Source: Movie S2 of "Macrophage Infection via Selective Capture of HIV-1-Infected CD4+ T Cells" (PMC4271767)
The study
The authors mix human monocyte-derived macrophages with HIV-1-infected CD4+ T cells, follow the cells by live imaging, imaging flow cytometry and viral DNA or protein assays, and test whether and how the two cell types interact and whether virus passes between them.

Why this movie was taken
It is part of the first live-imaging description of the cocultures. Primary macrophages were mixed with Jurkat-Tat-CCR5 T cells (a human T cell line) infected with HIV-1 CH077/mCherry, a virus carrying a CCR5-using transmitted/founder envelope. Red (mCherry) reports infection; only a fraction of the T cells were expected to be red (above 15% at 2 days after infection). Grey is the transmitted-light image; macrophages carry no dye of their own. Single panel. The printed clock (hh:mm:ss) runs from 0 to about 39 min over 40 frames, about 1 min apart. A scale bar is drawn; its length is not stated for this movie (10 µm in a related still figure).

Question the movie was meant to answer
How do macrophages and T cells behave towards each other in coculture, and does this differ between red and non-red T cells?

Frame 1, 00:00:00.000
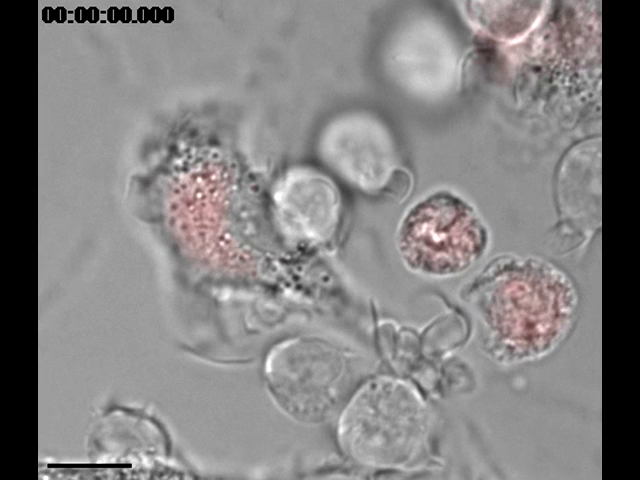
This coculture brings together two natural HIV-1 targets. Macrophages are large, adherent phagocytes that sample their surroundings with ruffles and protrusions, and engulf particles and damaged cells into phagosomes for degradation. Jurkat-derived T cells are rounder and loosely attached, and mCherry marks those expressing the viral reporter. The experiment asks whether macrophages merely touch T cells, hold them or engulf them, and whether infected cells are treated differently. Infected cells could be recognised through surface Env or through signs of dying, such as exposed phosphatidylserine; this movie carries no label for either.

At the start, a spread macrophage with a vesicle-packed body and thin lamellae has an unlabelled T cell against its flank, so contact alone does not require infection. Two mCherry-positive round cells, probably infected T cells, lie free nearby, and they differ. The compact one is coarse throughout with a tight edge, suggesting stress or early death, though viability is not measured. The other, lower one is larger and has a granular, ruffled, non-fluorescent rim around its mCherry, which is unusual for a plain T cell.

The macrophage already contains a broad mCherry-range signal dotted with vesicles, and a granular cell at the edge of the field, probably another macrophage, carries similar signal. Earlier uptake of infected material is plausible, but autofluorescence, their own infection or overlying cells remain possible. No engulfment has yet been seen.

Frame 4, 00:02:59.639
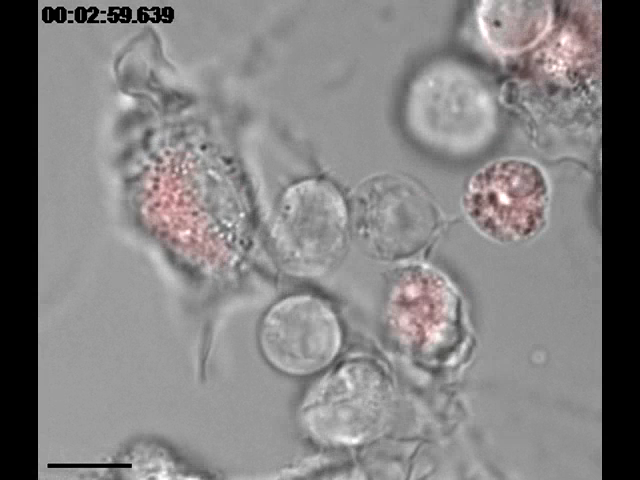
The coculture is exchanging contacts quickly, and the clearest new one involves an infected cell. The lower mCherry-positive cell shifts toward the T-cell cluster, meets thin looped membranes at its lower pole by about 2 min, and a minute later has thick membrane folds along one side. These could be actin-driven folds from a neighbouring macrophage beginning to grip it, but their parent cell cannot be traced, and the infected cell's own ruffling or blebbing would look similar. Uptake is not shown.

The other mCherry-positive cell stays coarse and granular, brushes its neighbours and then separates. A nearby unlabelled T cell sends a thin forked process toward both mCherry-positive cells, so T cells probe each other too.

The large macrophage pulls in its lower lamella, leaving a thin tail, and raises a broad ruffle at its opposite pole. The unlabelled T cells beside it stay smooth and outside it: so far, proximity has not led to engulfment.

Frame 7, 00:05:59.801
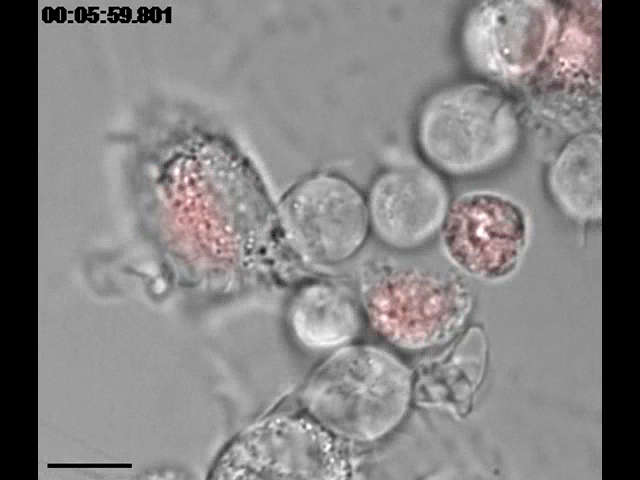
Macrophages are closing in on the T-cell cluster, but nothing is engulfed yet. The large macrophage loses its upper ruffle, trails thin fibres, then brings its vesicle-rich cytoplasm up against the unlabelled T cells by 6 min. A second vesicle-packed cell, probably another macrophage, advances beneath the lowest unlabelled T cell. It shows no mCherry-range signal, so the large macrophage's signal is unlikely to be autofluorescence common to all macrophages here. Both movements fit actin-driven protrusion and retraction during searching.

The lower mCherry-positive cell loses its thick folds within a minute and again shows the granular, ruffled, non-fluorescent rim it had at the start. It may be a macrophage already carrying infected material, or an infected T cell wrapped by one, rather than a free T cell.

The compact mCherry-positive cell drifts against an unlabelled T cell while staying coarse and without protrusions, consistent with stress or dying. Unlabelled T cells remain dynamic: one raises a lobe at 5 min that is gone by 6 min, another elongates and rounds up. Their smooth outlines suggest intact cells touching macrophages without being captured.

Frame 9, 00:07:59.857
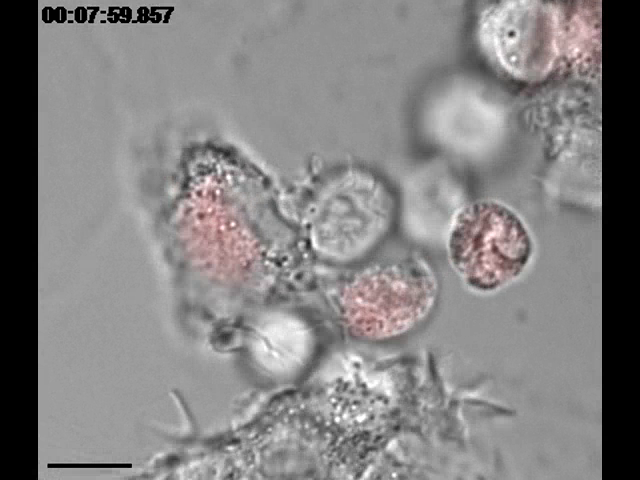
The second macrophage spreads quickly into the cluster. Within a minute its vesicle-rich cytoplasm occupies the site of the lowest unlabelled T cell, and by 8 min it has a broad, spiky margin, consistent with actin-driven spreading. That T cell can no longer be outlined, but this is not proof of engulfment: other T cells blur as the macrophage granules sharpen, so it may lie above the focal plane.

The large macrophage extends granular, bleb-like protrusions along its unlabelled neighbour. That T cell, spiky at 7 min, is round but wrinkled by 8 min, so it is reacting or being deformed, yet stays outside.

The lower mCherry-positive cell moves toward the large macrophage, and thin strands now lie between them. Its mCherry reaches the smooth lower edge, leaving a clear ruffled rim only on the opposite side, which weakens the idea of a fully wrapped T cell. The compact mCherry-positive cell remains coarse, round and uncaptured.

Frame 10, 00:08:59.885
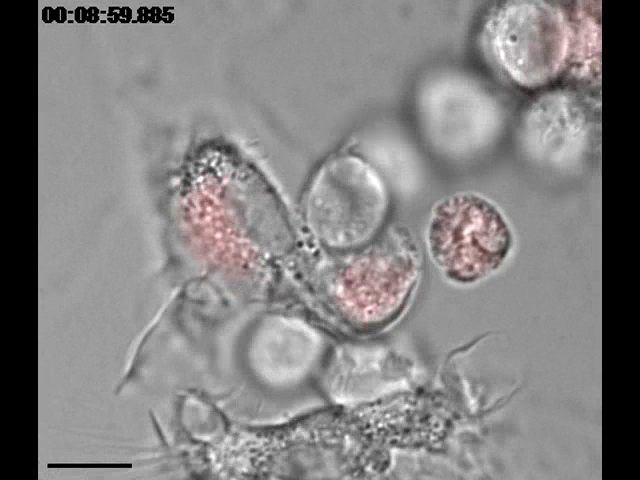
The large macrophage now appears to be cupping the lower mCherry-positive cell. Fibrous, vesicle-studded membrane runs from its flank beneath that cell and seems to continue as a thin, smooth rim around the lower and outer sides, with a gap between rim and mCherry. The mCherry region has become more compact inside a larger outline, which revives the wrapped-infected-cell reading I had weakened at 8 min. An actin-driven phagocytic cup would look like this, but the rim could instead be the cell's own unlabelled cytoplasm, and closure is not shown.

The unlabelled T cell resting against both loses its wrinkles and becomes a smooth oval within the same minute, so its deformation was reversible and it remains outside. The compact mCherry-positive cell drifts closer, still coarse and free.

The second macrophage pulls its margin into a concave arc between anchored ends, consistent with contractile retraction. In the large macrophage, signal lies beside a smooth, nucleus-like oval, suggesting a cytoplasmic or vesicular source.

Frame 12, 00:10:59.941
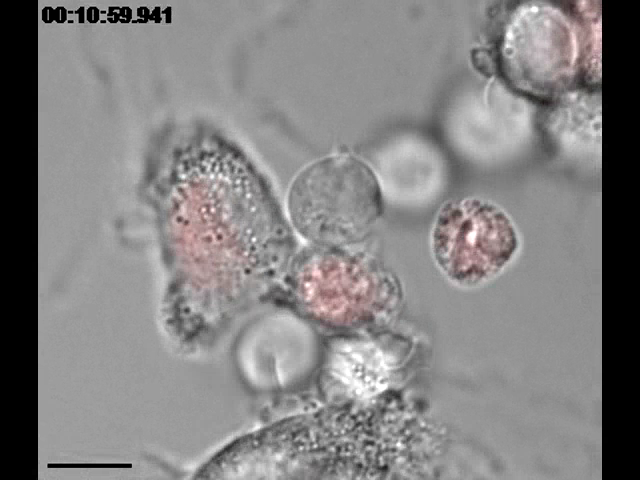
The lower mCherry-positive cell puts out a broad, thin membrane veil on the side facing away from the large macrophage. By 10 min the veil comes up close to the compact mCherry-positive cell, and by 11 min it has collapsed to a small blebbed rim without capturing anything. This rapid cycle fits actin ruffling by the cell itself and weakens my cup reading from 9 min, as does the loss of the fibrous strand beneath it. The cell stays a distinct body against the macrophage's flank, so contact persists but internalisation is not shown.

The large macrophage draws in the long fibre and loops at its lower pole and gathers dark granules into a knob there, while the second pulls its concave edge back into a smooth, convex margin; both probably reflect contractile retraction. The unlabelled T cell between the large macrophage and the cluster folds and lobes at 10 min, then becomes round again, still outside. The compact mCherry-positive cell remains coarse and free, so neither infection nor its granular, possibly stressed state has yet been enough for capture.

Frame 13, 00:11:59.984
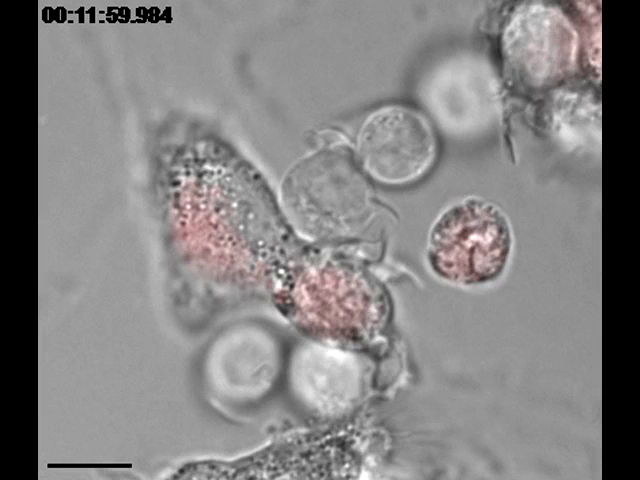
The large macrophage now looks joined to the lower mCherry-positive cell. Its vesicle-rich cytoplasm has pushed into the narrow gap between them, and a continuous outline runs from its flank around that cell. The mCherry stays in a compact, granular mass inside a clear rim, while thin, pointed sheets rise from the rim's upper side and a folded ruffle forms at its far lower corner. This strengthens the wrapped-cell reading I weakened at 11 min: actin-driven membrane could be enclosing an infected cell. Tight apposition to a second macrophage, or fusion, would look similar, and a trace of mCherry among the junctional vesicles does not prove transfer.

The second macrophage draws back, leaving fine strands that are probably retraction fibres. A smooth, round unlabelled T cell is clear beside it, so the one lost from view at 8 min may simply have been overlapped. The upper unlabelled T cell ruffles and sends out fine processes but remains outside, as does the compact mCherry-positive cell.

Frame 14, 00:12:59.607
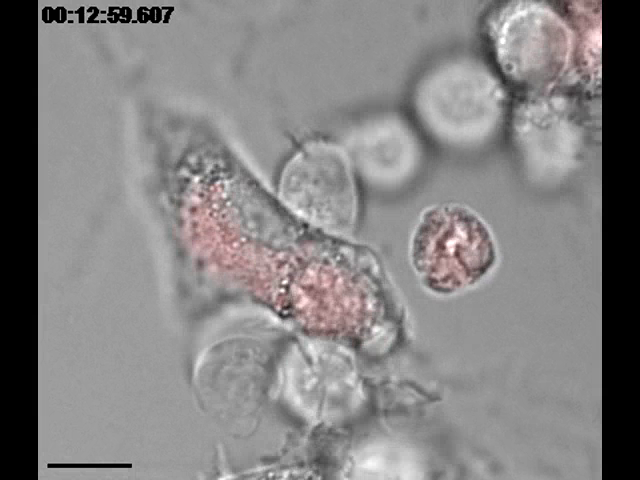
The large macrophage now seems to hold the lower mCherry-positive cell within its own body. A single smooth, taut margin runs from its flank over the upper side of that cell to a pointed far corner, replacing the separate sheets of a minute ago. Granules and clear, vacuole-like spaces lie between this margin and the mCherry mass, which stays round and distinct. This is the strongest support so far for engulfment of an infected T cell, with actin-driven membrane probably having spread around it, but a sealed phagosome is not shown and close overlap or fusion with another macrophage remains possible.

The macrophage's own signal now reaches the row of vesicles bordering the mass. Since it had signal from the start, this could be cytoplasm redistributing rather than transferred mCherry.

The adjoining unlabelled T cell narrows into an oval with a spiky tuft on its free pole, while those below fold and spread veils; all remain outside. The compact mCherry-positive cell is still free, so infection alone has not ensured capture.

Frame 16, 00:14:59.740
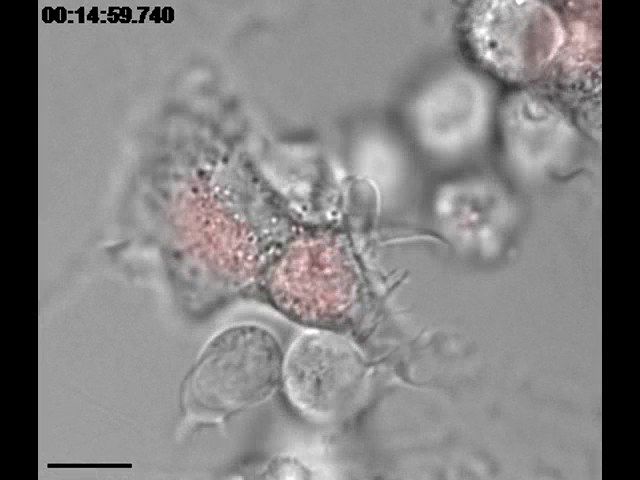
The large macrophage keeps the mCherry-bright mass close, but the smooth margin over it lasts only until 14 min. A minute later it has broken into spiky processes, a looped lobe and a long, curved filament reaching toward the compact mCherry-positive cell. Such rapid remodelling fits actin-driven probing, by the macrophage or by the held cell itself, so my engulfment reading remains unproven. The mass rounds up, and a dim, vesicle-filled band now separates it from the macrophage's own signal. Without visible mixing, cytoplasmic fusion is less likely; an enclosed T cell or a tightly apposed second macrophage still fits.

The adjoining unlabelled T cell, round at 14 min, becomes a folded, indistinct body by 15 min, with bright vesicles at the contact. It may be deforming or being gripped, but uptake is not shown. The T cells below lose their folds and round up, then one forms a forked foot.

The compact mCherry-positive cell shifts toward unlabelled T cells and looks lobed and dimmer; defocus prevents reading this as lysis.

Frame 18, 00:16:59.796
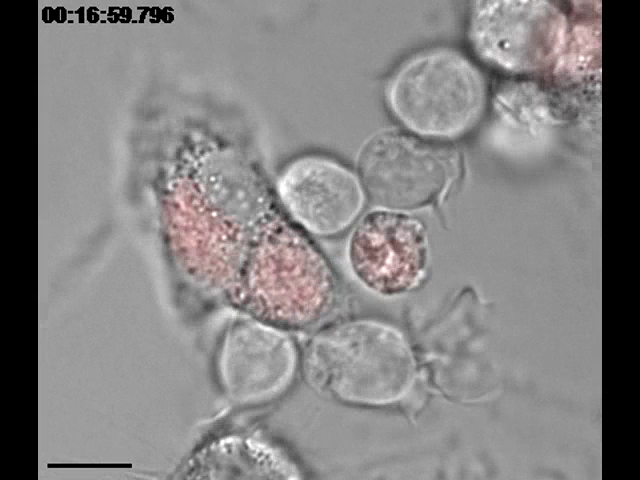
The large macrophage and the mCherry-bright mass draw together into one compact body, with the spiky processes and long filament gone by 16 min and a single taut margin running over both by 17 min. Retracting protrusions and cortical contraction would produce this, and it restores support for an infected T cell held inside the macrophage. However, the mass now fits the shape of that margin, and a vesicle-lined border still separates the two mCherry zones, so a tightly apposed second macrophage remains possible.

The compact mCherry-positive cell lies right beside this body at 16 min but is still out of focus, so it may be passing at another height rather than touching. A minute later it stands apart as a sharp, granular, mCherry-bright sphere. It was not captured, and its dimming at 15 min was defocus, not loss of contents.

The adjoining unlabelled T cell is smooth and outside again, so the possible grip at 15 min did not lead to uptake. Other unlabelled T cells keep ruffling, and one stretches a tail toward the second macrophage.

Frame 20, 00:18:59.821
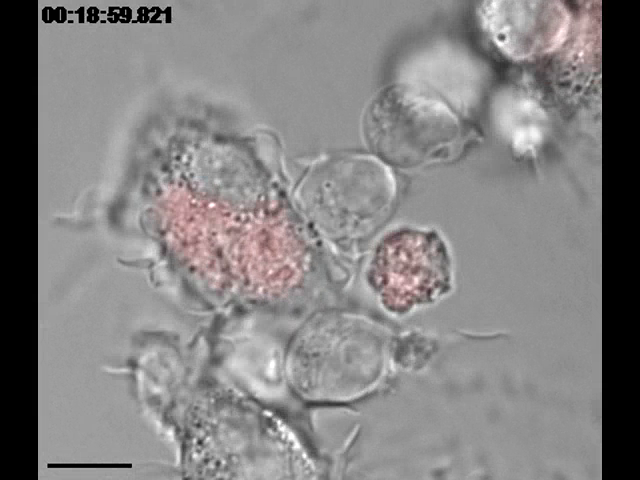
The large macrophage and the mCherry-bright mass are becoming harder to separate as one body. The vesicle-lined border fades at 18 min, and by 19 min mCherry forms a nearly continuous zone below the unlabelled, nucleus-like oval, with only traces of a seam. Cell fusion, which I called less likely at 15 min, is therefore open again, but the held mass sliding over the macrophage's own signal would look similar. Free cytosolic mCherry would probably spread further than this, so content mixing is not established. Spiky and looped processes reappear around the body, consistent with renewed actin-driven probing.

The second macrophage sends a granular lobe up toward the first. The unlabelled T cell between them turns wrinkled, then bright and indistinct; it may be squeezed or lifted out of focus, and uptake is not shown.

The compact mCherry-positive cell becomes lumpy and lobed while in focus, strengthening the suspicion of stress or early death, yet it stays free.

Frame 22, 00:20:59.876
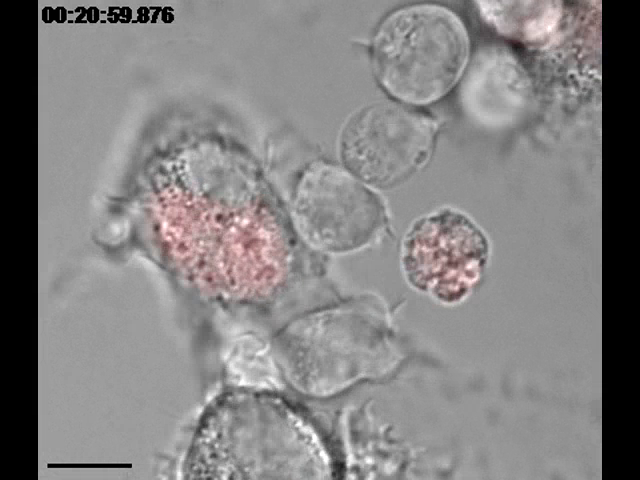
The large macrophage keeps its mCherry-bright partner, but their contents still show no clear mixing. A dark seam sharpens between the two mCherry zones at 20 min, then partly blurs by 21 min, so the fading I noted at 19 min is better explained by overlap or focus than by fusion. An enclosed infected T cell or a tightly apposed macrophage still fits. Most of the fine processes withdraw, leaving a looped, bleb-like knob on the far flank, probably collapsed ruffle membrane.

The second macrophage retracts its granular lobe into a taut, convex margin, consistent with cortical contraction. The unlabelled T cell between the macrophages now looks folded, bright and smaller in outline, perhaps squeezed, but is not visibly internalised. Its neighbour stretches from an oval into a polarised shape with a thin tail, while other unlabelled T cells line up in contact, smooth and uncaptured.

The compact mCherry-positive cell moves away, its signal increasingly patchy among clear granules, consistent with stress or dying, yet no macrophage pursues it.

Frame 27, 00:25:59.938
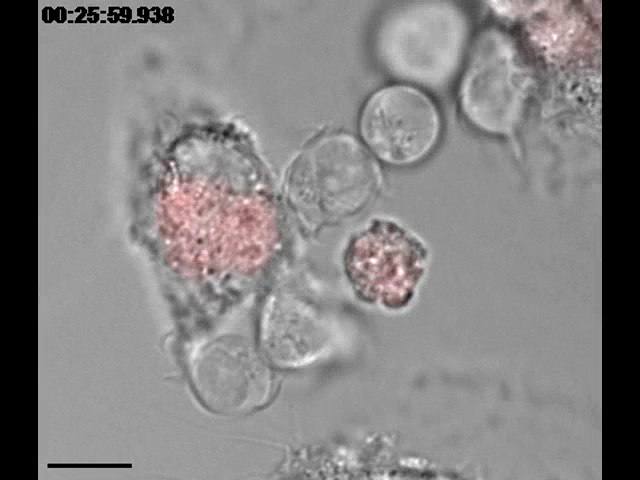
The large macrophage probes with its lower side. Looped ruffles unfold from its flank at 22 to 23 min and collapse by 24; at 25 min a thin curved membrane appears beside the unlabelled T cell below, and by 26 min granular cytoplasm reaches that cell and a fine rim partly surrounds it. This could be an early actin-driven cup or the T cell's own veil; uptake is not shown. That T cell was round again by 22 min, so its folded, shrunken look at 21 min was reversible and probably partly defocus.

The mCherry-bright partner stays with the macrophage throughout, a durable association unlike the brief T-cell contacts. The two zones pack into one block, but a notch persists, so neither fusion nor a sealed phagosome is established.

The second macrophage spreads sideways behind spiky ruffles at 23 min and meets the other lower unlabelled T cell at 24 to 25 min. It then withdraws by 26 min, leaving fine strands, probably retraction fibres, and that T cell stays outside: another macrophage has touched an uninfected-looking cell and let it go. The compact mCherry-positive cell drifts back toward the cluster, increasingly lobed, consistent with stress or dying, yet still uncaptured.

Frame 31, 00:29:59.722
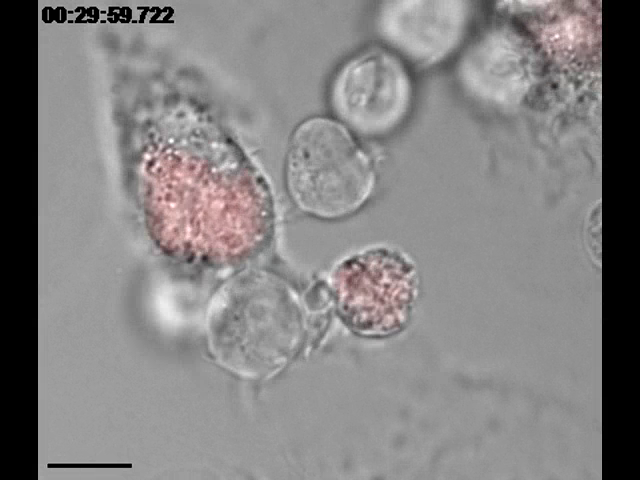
The large macrophage makes its first clear contact with the compact mCherry-positive cell. Small membrane loops unfold from its flank toward that cell at 27 min and are gone by 28 min. By 29 min a thin margin continues from the macrophage's flank along the intervening unlabelled T cell to a small loop on the target, and a fine process follows the target's lower edge; at 30 min the loops enlarge there. This fits an actin-driven process starting to tether the cell, though the unlabelled T cell's own ruffles or blebs could add to it. The target rounds up from its lobed shape by 28 min, then shifts beside that T cell, still outside, coarse and mCherry-bright.

The partial rim at 26 min did not lead to uptake: both lower unlabelled T cells are round and outside at 27 min, and one later blurs, probably lifting from the focal plane. The upper T cell presses against the macrophage, then separates.

The macrophage withdraws its lower cytoplasm and extends a granular lamella at the opposite pole, consistent with repolarisation. Its mCherry-bright partner moves with it; the two zones now form one smooth-edged block, with only a shallow upper notch. Fusion or enclosure remains possible, but neither is proven.

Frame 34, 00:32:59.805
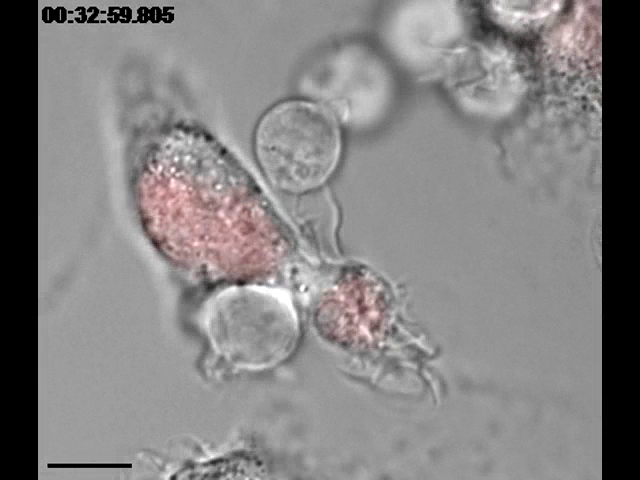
The large macrophage now appears to engulf the compact mCherry-positive cell. The thin strand at 30 min widens into a cytoplasmic arm, and by 31 min a clear membrane rim follows the infected cell's outline. By 33 min granules occupy the arm, and folded ruffles extend past the far side of the cell. Actin-driven membrane advancing around a target would produce this sequence, which strengthens the tether reading from 30 min. The target's own ruffling is less likely, since it had stayed largely free of protrusions. A sealed phagosome is not shown. Its mCherry stays granular and confined, with no visible spread into the arm.

The macrophage's main body elongates toward its target, and its two mCherry zones remain one block.

The unlabelled T cells stay outside: the upper one forms a pointed foot, then rounds up with thin processes between it and the arm, while the lower one remains round beside it. The stress-like state of the captured cell, as well as infection, could explain this selectivity.

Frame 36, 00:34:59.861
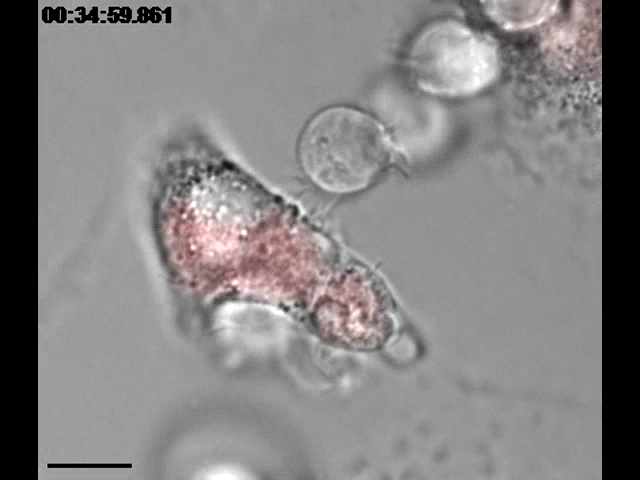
The large macrophage is now drawing its body up around the captured mCherry-positive cell, extending the engulfment seen at 33 min. The loose ruffles beyond the target collapse by 34 min into a close granular rim with a clear knob at its far pole. By 35 min one taut margin runs from the macrophage over the target to that knob, and the cytoplasmic gap has nearly closed. The target hardly moves while the macrophage's rear shortens and its body advances, so rear contraction probably helps bring the cell body to its prey after actin-driven membrane has surrounded it. A sealed phagosome is still unproven. The target's mCherry stays coarse and bounded, with no sign yet of digestion or release.

A dark seam reappears between the macrophage's two older mCherry zones at 34 min, so their "one block" look was packing or overlap, not evidence of fusion.

The upper unlabelled T cell moves away trailing only thin strands, while the lower one blurs out of focus; neither is visibly engulfed.

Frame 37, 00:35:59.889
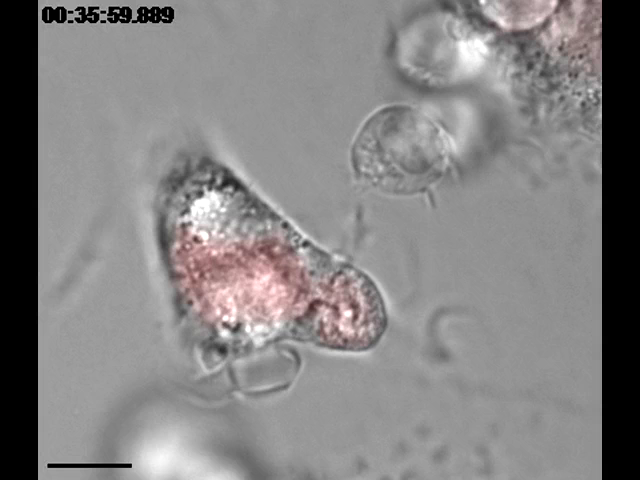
The large macrophage has now largely enclosed the captured mCherry-positive cell. The knob at the target's far pole is gone, and one smooth margin runs from the macrophage's flank around a rounded lobe containing the target, with granular, unlabelled cytoplasm between margin and mCherry. This fits actin-driven membrane completing its advance and the cortex then tightening, and is the strongest evidence for engulfment so far. Closure above and below the focal plane cannot be seen. The target's mCherry remains coarse and distinct, so neither digestion nor content release is evident.

The macrophage also broadens into the site of the lower unlabelled T cell, where looped, clear-walled membranes, probably ruffles or blebs, now appear. That T cell was already blurred and cannot be traced, so its loss from view is not proof of uptake. The upper T cell moves farther off, intact and with a nucleus-like oval visible.

The seam between the older mCherry zones fades again, which still does not establish fusion.

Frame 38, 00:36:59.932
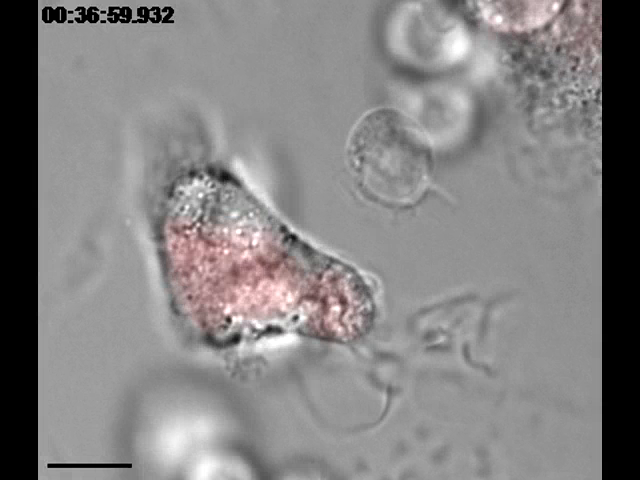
The large macrophage smooths its outline over the captured mCherry-positive cell. The waist that set off the target's lobe at 36 min fills out, and the macrophage's margin now tapers over both. Redistributed cytoplasm or cortical contraction after engulfment would produce this and further supports uptake, although a sealed phagosome still cannot be shown. The target is not visibly carried deeper: it and the older mCherry zone shift back together and stay about equally far apart, touching as they have since 35 min. The target's coarse texture and dark internal fold persist, so the contact looks like packing rather than mixing or digestion.

The macrophage also resumes probing. A faint, broad lamella extends from its opposite pole, while thin looped and branched membranes appear beyond the target, consistent with actin-driven ruffling. The clear-walled loops beneath it give way to a small granular patch and a wider, thin arc; this rapid turnover favours ruffles or blebs over a captured T cell.

The upper unlabelled T cell stays round and free, keeping a thin spike.

